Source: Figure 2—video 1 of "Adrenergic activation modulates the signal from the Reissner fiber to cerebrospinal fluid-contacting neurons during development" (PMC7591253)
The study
The authors work on zebrafish embryos and ask how the Reissner fiber, a thread of SCO-spondin protein in the cerebrospinal fluid (CSF), relates to spinal neurons that contact the CSF (CSF-cNs) and to the shape of the body axis. Embryos homozygous for scospondin icm15 do not form the fiber; heterozygotes do.

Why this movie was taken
It compares spontaneous calcium signals in siblings of three genotypes. Three stacked panels, labelled in the frames: scospondin +/+ (top), icm15/+ (middle), icm15/icm15 (bottom). Each is a sagittal view of the spinal cord of a living, paralysed embryo at about 30 hpf, filmed by spinning disk confocal. Tg(pkd2l1:GCaMP5G) puts a calcium sensor in CSF-cNs (grey, brighter when calcium rises). The line labels dorso-lateral cells (upper) and ventral cells (lower). Acquired at 4 Hz, displayed at 80 Hz; no clock is printed, and the real time per frame of this file is unsure. Scale bar 30 µm.

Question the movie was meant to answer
What spontaneous calcium activity do dorso-lateral and ventral CSF-cNs show in each genotype, and does it differ between genotypes?

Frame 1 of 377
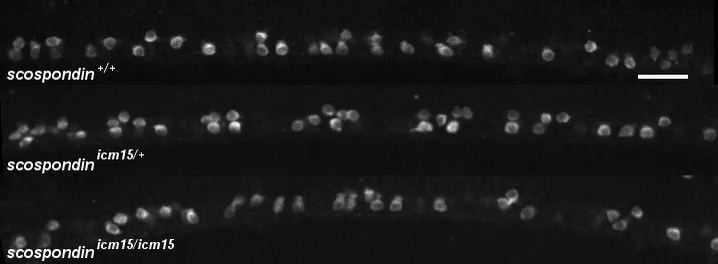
CSF-contacting neurons line the central canal of the embryonic spinal cord, where all three siblings show them as a string of small round somata, in places stacked as a ventral cell by the floor plate and a dorso-lateral cell above it. From other work, these GABAergic sensory neurons each extend a ciliated, microvilli-bearing apical process into the CSF, and their calcium-permeable channel Pkd2l1 supports spontaneous activity and responses to mechanical and chemical cues. The Reissner fiber, not labelled here, runs through the canal close to the ventral cells; it could pass on mechanical stimuli from flow or bending. Comparing genotypes asks whether losing it quiets these neurons, and because the embryos are paralysed, muscle contraction should contribute little.

At this moment, GCaMP5G fills the cytoplasm and leaves many nuclei darker, giving ring-like somata. Some cells are brighter, including ventral cells in the +/+ and icm15/+ embryos, but one frame cannot separate a calcium rise from higher sensor expression or better focus. The homozygous mutant still has CSF-cNs at comparable resting brightness, so the neurons form without the fiber. Their row is arched, consistent with the abnormal axis curvature known in fiber-less embryos. Activity can be judged only from brightness changes over time.

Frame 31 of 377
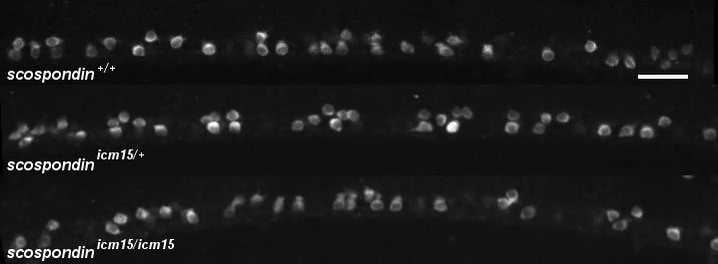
Ventral CSF-cNs are firing spontaneous calcium transients in the two genotypes that form the Reissner fiber. In the +/+ embryo, two ventral cells about 44 µm apart brighten together near frames 6–7 and are back near baseline about five frames later, while the ventral cell between them stays steady; both rise again near frame 24, more weakly. In the icm15/+ embryo, one ventral cell fluctuates, becomes the brightest cell in the row and is high again now, and another, which already fired near frame 9, has just risen once more.

Because brightness changes in single cells without movement of their somata, GCaMP5G is reporting real calcium rises, probably calcium entry through Pkd2l1 and any voltage-gated channels it recruits. The silent neighbour argues against a uniform wave, although a shared stimulus could explain the paired rises.

Dorso-lateral cells of the siblings show no clear transient. In the icm15/icm15 embryo one neuron rises by about a third over frames 12–15 and decays over the next ten or so, while the rest of the row holds nearly constant calcium. Calcium can therefore rise in a CSF-cN without the fiber, but less often and in fewer cells, which fits the fiber supporting ventral activity; the interval is short.

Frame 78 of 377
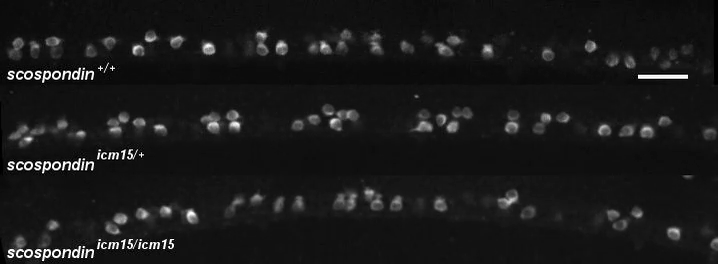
The ventral CSF-cNs keep firing separate calcium transients in the embryos that form the Reissner fiber. In the +/+ embryo, one ventral cell flares strongly, stays high over about frames 40–48 and is back near its resting level by 52, while its nearest ventral neighbour stays steady. In the icm15/+ embryo, the two ventral cells that were high at the start fall within about eight frames. The brighter one then fires again over frames 57–62 and recovers more slowly, in steps, with a renewed rise near 72, so the same neuron can be recruited repeatedly.

This pattern suggests that channel openings, probably of Pkd2l1, bring calcium in for a time before pumps and buffers clear it. Because the cells fire at different times, each probably has its own trigger, such as local contact with the fiber or intrinsic channel noise; the movie cannot separate these.

Activity is not confined to clearly ventral cells of the siblings. An upper-lying icm15/+ neuron near one end of the row, probably dorso-lateral, rises by more than half over frames 45–52. In the icm15/icm15 embryo, an upper cell at the top of the arch rises by about 40% at frame 41, and the neuron that fired near frame 15 rises again by about 30% at 76–78. Most other dorso-lateral and mutant cells stay steady, so the contrast between genotypes is one of frequency, with one embryo each.

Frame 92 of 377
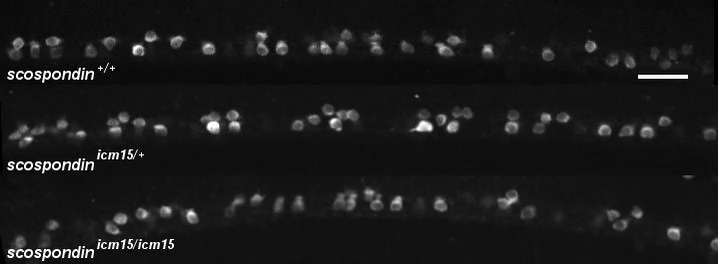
Two ventral CSF-cNs in the icm15/+ embryo now reach high calcium together, about 125 µm apart. One rises moderately, dips, then flares; the other stays near rest until it jumps over the last three frames. The ventral cells between them, and the dorso-lateral cell directly above the second one, barely change, so calcium is not spreading from cell to cell. Chance or a shared mechanical input along the fiber could explain the timing. A ventral cell in the separate +/+ embryo peaks within a frame of them, which shows that such coincidences arise without any shared input.

The jump fits abrupt channel opening, probably Pkd2l1 with recruited voltage-gated calcium channels. The signal extends into the base of a thin process from the second soma, probably its axon.

In the +/+ embryo, that late-climbing cell remains elevated, two other ventral neurons fire around frames 79–82, and a dim ventral cell jumps briefly at frame 85. In the icm15/icm15 embryo, one neuron rises by more than a third over frames 89–92 while its neighbours stay steady, so fiber-independent activity continues at a low level. The dorso-lateral cells of the siblings show no comparable transient.

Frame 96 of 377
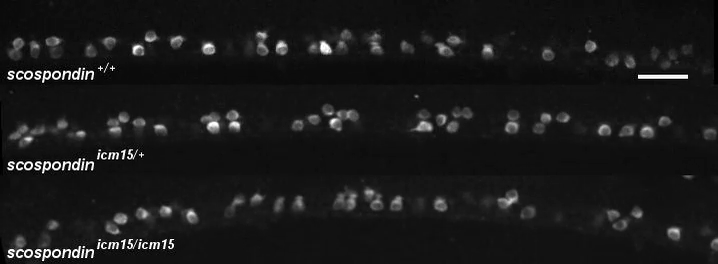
Calcium entry and clearance are running side by side in different ventral CSF-cNs. In the +/+ embryo, one ventral neuron rises within about two frames and stays high through the last three. A second ventral cell, about 70 µm away, brightens more modestly a frame or so later, while the cells between them barely change. The short lag could be chance or a shared mechanical input. It cannot be read as a travelling signal.

In the icm15/+ embryo, both neurons that were high together are now declining on different schedules. The one with the labelled process falls mainly in the first two frames, and the other has lost only a little by the end. Their calcium is therefore probably being cleared independently by pumps and buffers after channels close, although GCaMP5G's own off-rate also slows the apparent decay.

The icm15/icm15 neuron that rose by frame 92 clears most of its calcium by 96 as well, confirming a true transient without the fiber. Clearly dorso-lateral cells show no transient.

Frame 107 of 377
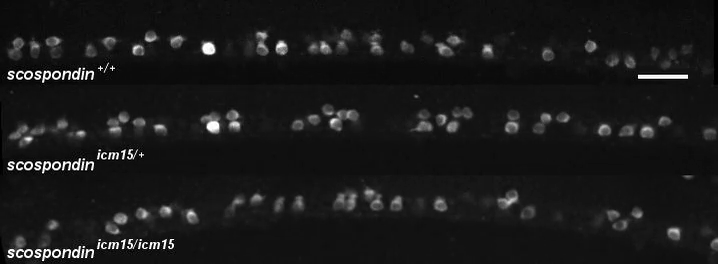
Two ventral CSF-cNs climb again, each outlasting the partner it was paired with earlier. In the icm15/+ embryo, the neuron that was recovering dips slightly, climbs steeply over frames 98–100 and stays near the top of the display range through 107. Its former partner, the cell with the labelled process, shows only a weak shoulder near frames 99–100 and then falls to rest. In the +/+ embryo, the brightest ventral cell recovers within about four frames. The ventral cell that had risen only modestly alongside it climbs in steps, at about frames 98, 103 and 106, to reach the top of the display range. Another ventral neuron about 44 µm from it also steps upward, peaking near 105.

The steps suggest that separate bouts of channel opening add up before each is cleared, and the icm15/+ plateau may hide similar bouts behind display saturation. Weak or absent activity in the former partners favours local or intrinsic triggers over an input that always drives distant cells together, although it does not exclude the fiber as their source.

The ventral and dorso-lateral cells beside the refiring icm15/+ neuron stay steady. The icm15/icm15 neuron that fired near frame 92 rises again, by about a fifth, near 103; no clearly dorso-lateral cell shows a transient.

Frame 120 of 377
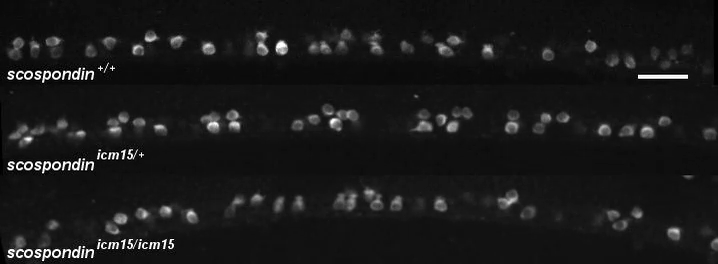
Calcium is being cleared from the two ventral CSF-cNs that were high, while two neighbouring ventral cells begin to fire together. In the +/+ embryo, the flaring neuron stays near its peak for about four frames, falls by 114 and is close to rest by about 118. The icm15/+ neuron holds its high level longer, then falls mainly between frames 116 and 120. Because it stayed high for most of the interval before dropping quickly, its calcium entry was probably sustained by prolonged or repeated channel opening rather than its clearance being slow, although display saturation hides the true peak.

Near frame 117 two other +/+ ventral neurons, about 11 µm apart, jump in the same frame. One is already dimming by 120 while the other, about 45 µm from the recovered cell, keeps climbing. Their matched onset could reflect a shared local input, such as movement of the fiber past both, or chance. The nearer of the two had also fired alone near frame 109, so the pair is not rigidly linked.

Dorso-lateral cells and icm15/icm15 neurons show no clear transient in this interval.

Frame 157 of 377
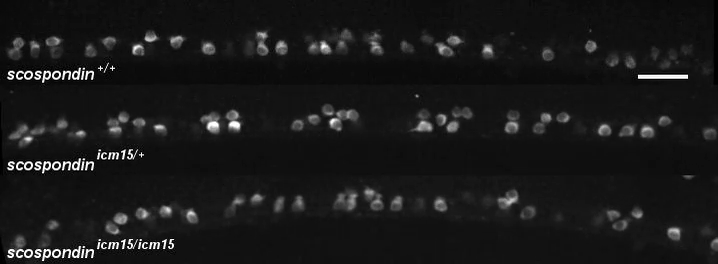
Ventral CSF-cNs keep firing, now including close neighbours. In the +/+ embryo, the neuron that was high recovers as the ventral cell about 11 µm away flares. That one is back near rest by frame 132, when a third fires on the opposite side of the first. This back-and-forth order argues against a wave travelling along the canal. A more distant ventral cell flares around frame 145, then the second and third rise together at 151.

In the icm15/+ embryo, the cell with the process jumps at frames 123–124, stays high until about 131 and then declines. Two adjacent ventral neurons about 12 µm apart begin to rise together near frame 134 and are both high at 139 and 157, but in between one returns near rest while the other stays raised. They may share a local input, perhaps fiber contact, without being rigidly coupled; chance remains possible, since their later behaviour in this interval differs.

The dorso-lateral cells directly above these active neurons stay steady, so here the stimulus or the responsiveness is restricted to ventral cells. The icm15/icm15 neurons show no clear transient in this interval.

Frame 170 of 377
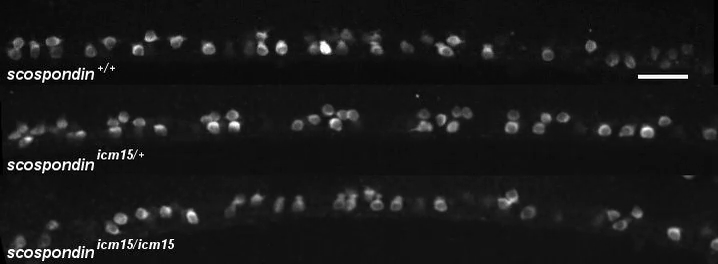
A +/+ ventral CSF-cN is holding calcium high for an unusually long time. It climbs over frames 157–161 and stays near the top of the display range through 170, so calcium entry is probably sustained or repeated, although saturation hides any separate peaks. About 26 µm away, a second ventral neuron fires slightly less brightly, peaking near frame 166 and falling back by 168. The first stays high throughout, so the two are not clearing calcium together, and the dimmer cell between them barely changes.

In the icm15/+ embryo, the adjacent pair separates. One cell is near rest by about frame 163, whereas its neighbour keeps most of its raised signal to the end of the interval. Even if one input started both, calcium entry therefore lasts longer in one cell than in the other. The cell with the process fluctuates and then returns toward rest, while a distant ventral neuron jumps at frame 169.

Dorso-lateral cells stay steady. One icm15/icm15 neuron, the one that fired near frames 15 and 77, climbs by about a quarter over the last three frames while its neighbours hold steady, so calcium entry without the fiber appears to be starting again.

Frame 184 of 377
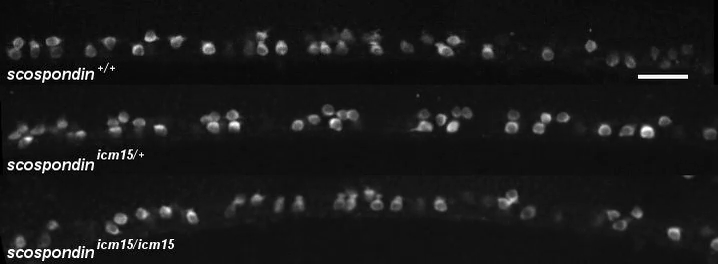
The prolonged calcium rise in the +/+ ventral CSF-cN now ends. The neuron is still high at frame 172, falls steeply over 174–177 and is near rest by 179, then shows a small second rise around 182 that is gone by 184. Clearance is quick once it starts, which supports sustained or repeated calcium entry as the cause of the long plateau.

In the icm15/+ embryo, the member of the adjacent pair that stayed raised peaks again near frame 175 and only partly recovers by 180. Its partner settles to rest and the dorso-lateral cell directly above stays steady. This weakens the idea that a common input always drives the pair, and favours a trigger local to each cell, by fiber contact or intrinsic channel opening. Two other ventral neurons, about 115 µm apart, brighten toward the end, and an upper-row neuron, probably dorso-lateral, rises by about a third over 180–184.

The icm15/icm15 neuron that began to rise at 168 stays raised by about a quarter to a third until about frame 182, with small repeated peaks, then falls close to rest by 184. This is a genuine, rather prolonged transient without the fiber, so the mutant neurons can sustain or repeat calcium entry too.

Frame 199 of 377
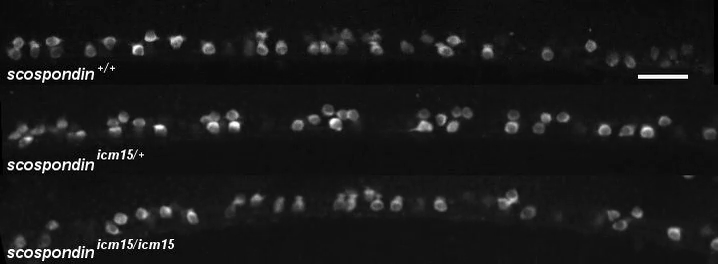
The icm15/+ ventral CSF-cN with the visible process fires twice in quick succession. It is high at frame 187, partly recovers by 189, peaks again at 190–191 and has fallen by 194. Resolving two peaks this close together supports repeated bouts of calcium entry, probably channel openings that restart before clearance is complete; similar bouts could underlie the earlier plateaus. The base of the process brightens with the soma, so calcium rises there too, perhaps because excitation or diffusion reaches it.

The ventral neuron about 17 µm away loses calcium over the same period, and the dorso-lateral cell above barely changes, so local calcium spread is not evident. The distant ventral neuron that was high at 184 recovers by about 192 and then fires again at 194–196, while another rises modestly by 199. The upper-row neuron that had risen returns near rest by 188.

In the +/+ embryo, activity is sparser: one ventral neuron steps upward from frame 189 and remains raised through 199. An upper-row neuron, probably dorso-lateral, rises by nearly 30% over the last three frames. Dorso-lateral cells are thus quieter than ventral ones but not silent. The icm15/icm15 neurons show no new clear transient.

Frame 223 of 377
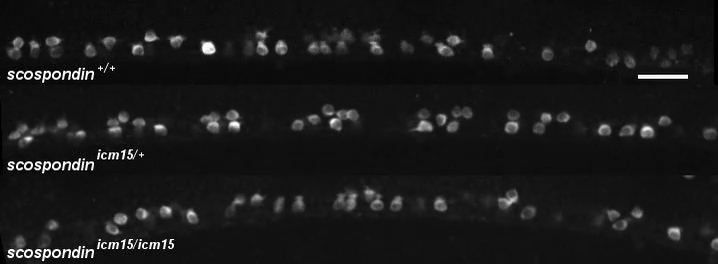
An upper-row icm15/+ CSF-cN, probably dorso-lateral, now fires clearly. It rises over frames 203–205 by well over half above rest, decays by about 211 and leaves the ventral cell just below it and the upper neighbour almost unchanged. Dorso-lateral cells can therefore produce large transients, so their quiet elsewhere reflects rarer triggering rather than an inability to fire.

The +/+ ventral neurons are mostly in a lull, with only brief, small rises, until one fires strongly. It is near rest at frame 219, jumps at 220 and reaches the top of the display range by 223, which fits abrupt channel opening, probably of Pkd2l1 with recruited voltage-gated channels. Two other ventral neurons, about 33 and 44 µm away, rise more weakly within a few frames of it, so a shared input or chance is possible, but only one cell fires strongly.

In the icm15/+ embryo, several ventral neurons stay active, including the process-bearing cell, which peaks near frame 209. The lull is therefore specific to one embryo, and a short silence says little about genotype. The icm15/icm15 neurons show only small rises.

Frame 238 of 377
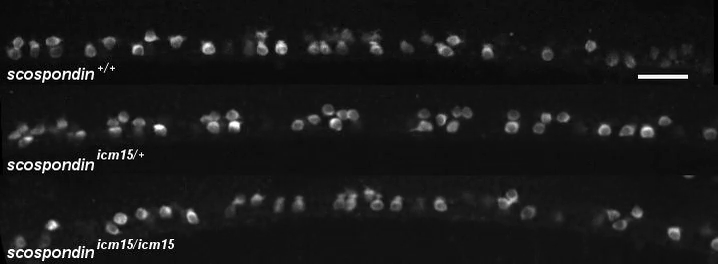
Calcium is being partly cleared from the +/+ ventral CSF-cN that fired at the end of the lull. The neuron stays high through about frame 228, drops by 230 and then hovers above rest with small re-rises, so calcium entry has probably weakened rather than stopped; GCaMP5G's own off-rate also stretches the tail. Near frame 236 two other +/+ ventral neurons, about 11 µm apart, rise within a frame of each other. The nearer one soon falls back, while the other, about 44 µm from the first cell, peaks at 237. This pair also jumped together at frame 117, so a shared local input is plausible, though chance remains possible.

In the icm15/+ embryo, one ventral neuron rises by about 40–50% from frame 232 and remains raised, while others fluctuate.

An icm15/icm15 neuron near one end of the row shows small rises from about frame 224, then roughly doubles its signal between 235 and 238, while its immediate neighbours barely change. It is the strongest calcium rise so far in this embryo, showing that a CSF-cN can be driven hard without the fiber, perhaps through intrinsic Pkd2l1 opening. Its dorso-lateral or ventral identity is uncertain on this curved axis.

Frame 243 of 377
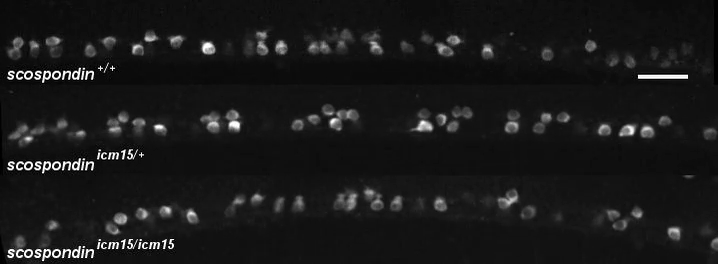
The icm15/icm15 neuron that brightened at frame 238 now clears its calcium. It dims over the next few frames and is close to rest by 243, so this was a true transient. It adds to the smaller events seen earlier in other mutant cells: without the Reissner fiber, calcium can still rise in several CSF-cNs, probably through intrinsic Pkd2l1 opening or another input, but only occasionally.

In the icm15/+ embryo, the ventral cell with the process climbs from about frame 240 and is high by 243, with its process base brightening too. Another ventral neuron, about 125 µm away, rises at nearly the same time. This is not the partner it had at frame 92, which lay a similar distance away in the opposite direction and does not join in now. A repeated link along the canal is therefore not supported, and chance is a sufficient explanation. The dorso-lateral cell above the process-bearing neuron stays steady.

In the +/+ embryo, the ventral neuron that fired near 223 rises again at frame 240 and remains raised, while the one that peaked at 237 loses most of its signal by 240. Calcium entry thus restarts in one cell as it ends in the other.

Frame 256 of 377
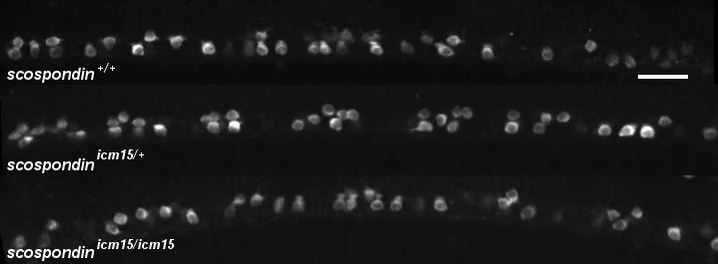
A second pair of neighbouring ventral CSF-cNs in the icm15/+ embryo reaches high calcium together. One of them rose with the process-bearing cell near frame 243 and stays raised; the other, about 10 µm away, climbs from about 248, and both are very bright by 256. They are not the adjacent pair that was high at frames 139 and 157, which lies much farther along the canal. Their overlap fits a shared local input, but they start several frames apart, so independent triggers or chance remain possible.

The process-bearing cell loses most of its calcium by about frame 247, fires again at 250 and is recovering by 253, while the distant neuron that rose with it stays high. This weakens the case for a common drive along the canal.

Another icm15/+ ventral neuron, one of the earlier pair, dips slightly, then flares near frame 250 and stays high, while its own neighbour and the dorso-lateral cell directly above it barely change. In the +/+ embryo, the raised ventral neuron holds its calcium until about 249 and then partly recovers.

An upper-row +/+ neuron brightens modestly from about frame 252; other dorso-lateral cells remain steady, and no icm15/icm15 neuron starts a clear transient by 256.

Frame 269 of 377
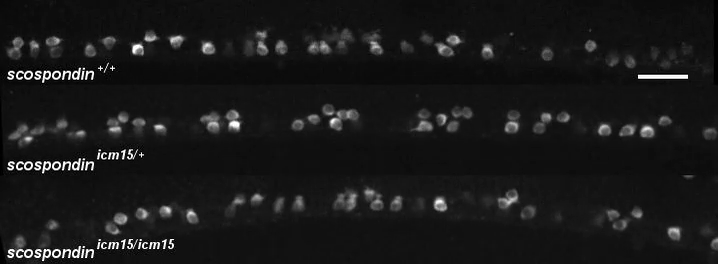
The two neighbouring icm15/+ ventral CSF-cNs are clearing calcium on separate schedules after being high together. One loses much of its signal between frames 257 and 260, while its neighbour, about 10 µm away, stays near the top of the display range until about 263, then dims and remains somewhat raised at 269. Because they also started several frames apart, calcium entry is probably controlled largely in each cell, even if a shared input contributed to the overlap.

In the +/+ embryo, a ventral neuron flares briefly near frame 265 and is already dimming by 267. Another, about 75 µm away, brightens by 268–269 while the cells between show only smaller changes, so each probably has its own trigger.

An icm15/icm15 neuron near the top of the arch, far from the one that fired at 238, brightens gradually from about frame 263 and then faster, reaching more than half above rest at 269. Its slow climb suggests calcium entry building up over several frames, again without the fiber. Clearly dorso-lateral neurons in the siblings show at most modest rises.

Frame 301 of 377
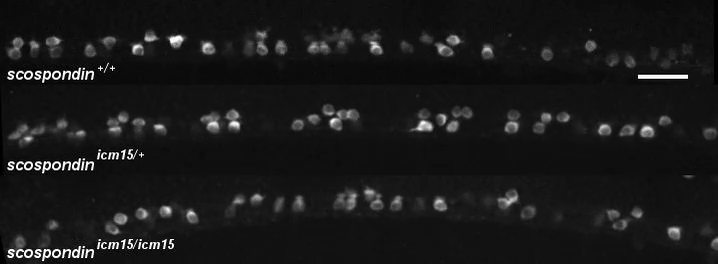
An upper-row +/+ CSF-cN, probably dorso-lateral, goes through the longest transient yet seen outside the ventral row. It rises briefly near frame 271, jumps at 283, falls only partway by 288, stays raised and climbs again at 301, while the nearest ventral cells change much less. Its position above the ventral row supports a dorso-lateral identity, though depth and tilt leave some doubt. Calcium entry is therefore probably repeated or sustained in this cell, and activity is biased toward ventral cells rather than exclusive to them.

The icm15/icm15 neuron near the top of the arch is close to rest by frame 274, which makes it a true transient, and it rises again by about a quarter near 300. Fiber-independent calcium entry thus recurs in the same mutant cell.

The +/+ ventral neuron that was high at 269 recovers by about 276. In the icm15/+ embryo, the longer-active member of the second adjacent pair rises again around frame 280, stays mostly raised until about 297 and then dims, while its neighbour shows only a brief, small rise. The process-bearing cell climbs from about 294 to a peak at 301, along with its process base. These separate events again favour triggers local to each cell.

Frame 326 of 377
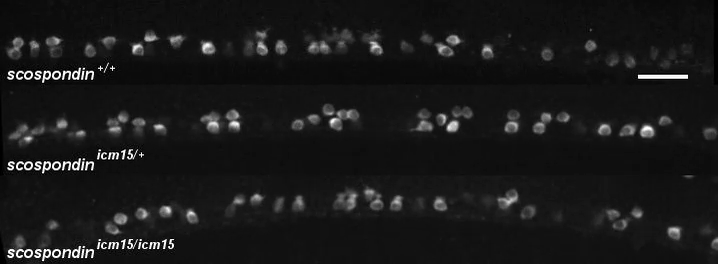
The process-bearing icm15/+ ventral CSF-cN fires again soon after clearing its calcium. It recovers by frame 304, remains slightly raised, flares at 313 with its process base, and is near rest by 317. Such quick recovery and refiring fits brief bouts of calcium entry, probably through Pkd2l1 and the voltage-gated channels it recruits.

The ventral neuron about 17 µm away dims from a moderately raised level and shows no matching flare at 313. It then fires alone by 326, while the process-bearing cell stays near rest. This alternation again favours triggers local to each cell, and the dorso-lateral cell above the process-bearing neuron stays steady throughout.

In the +/+ embryo, the upper-row neuron holds its calcium until about 304, then falls to rest by about 312 and remains quiet, ending a long period of raised calcium. A ventral neuron brightens by about 40% near 315 and then declines.

An icm15/icm15 neuron, the one that fired near frames 92 and 103, jumps by about 40% in a single frame at 324 and is already decaying at 326, while its neighbours hold steady. Its abrupt onset resembles the sibling transients, so the mutant cell's calcium response is intact even though it is used rarely.

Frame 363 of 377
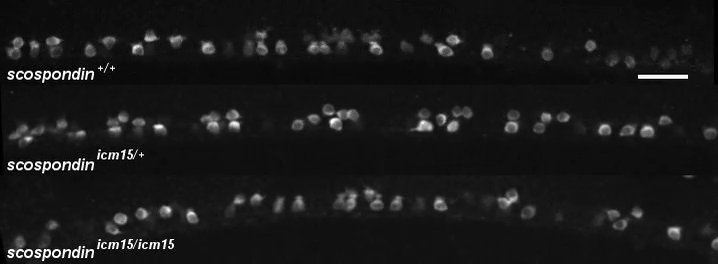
The process-bearing icm15/+ ventral CSF-cN fires again at the end of a quieter stretch, rising from near rest at frame 359 to high calcium by 363, with its process base brightening too. The neuron about 17 µm away clears its earlier transient in steps until about 340, fires again near 347, then jumps at 361–362 and is already dimming by 363. The earlier alternation between these two cells is therefore not a fixed rule. A shared local input or chance could explain their overlapping rise, and the dorso-lateral cell above the process-bearing neuron again barely changes.

Elsewhere in the icm15/+ embryo, one ventral neuron stays raised until about 345 before dimming, which fits prolonged or repeated calcium entry, while the second adjacent pair is active together around 329–335. In the +/+ embryo, two ventral neurons brighten around 327–330 and then decline, and the upper-row neuron rises briefly near 343.

The icm15/icm15 neuron that jumped at 324 is near rest by 330. Other mutant cells show only small rises, about a fifth or so, so their calcium events remain infrequent and weak while ventral activity continues, intermittently, in the fiber-forming siblings.

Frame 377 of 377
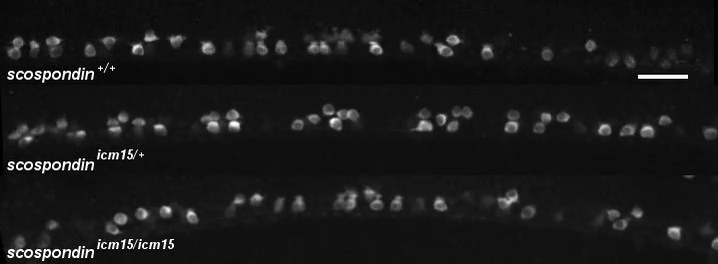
The process-bearing icm15/+ ventral CSF-cN completes another transient: its soma and process base peak near frame 365, lose much of their signal by 368 and approach rest by about 372–374. The fast drop followed by a slower tail again fits calcium entry stopping and clearance taking over. The neuron about 17 µm away had peaked a few frames earlier and falls to rest, so their joint rise looks less like a common drive. The dorso-lateral cell above stays steady. Near frames 372–374 the first adjacent icm15/+ pair rises again, each by about a quarter. Single +/+ and icm15/icm15 neurons show only similarly modest rises.

Over the whole movie, spontaneous activity is frequent and mostly ventral in the two fiber-forming siblings and sparse in dorso-lateral cells. In the mutant it is reduced but present: counting rises of at least 20% gives roughly 120 ventral events in +/+, 100 in icm15/+ and 14 in all icm15/icm15 cells, from five neurons. This fits the Reissner fiber promoting ventral CSF-cN activity, probably mechanically through Pkd2l1; in older larvae, cutting the fiber also lowers it (PMC10617989). One embryo per genotype cannot prove it, nor separate fiber loss from altered axis shape. CSF circulation was reported normal in scospondin mutants (PMC6089837).

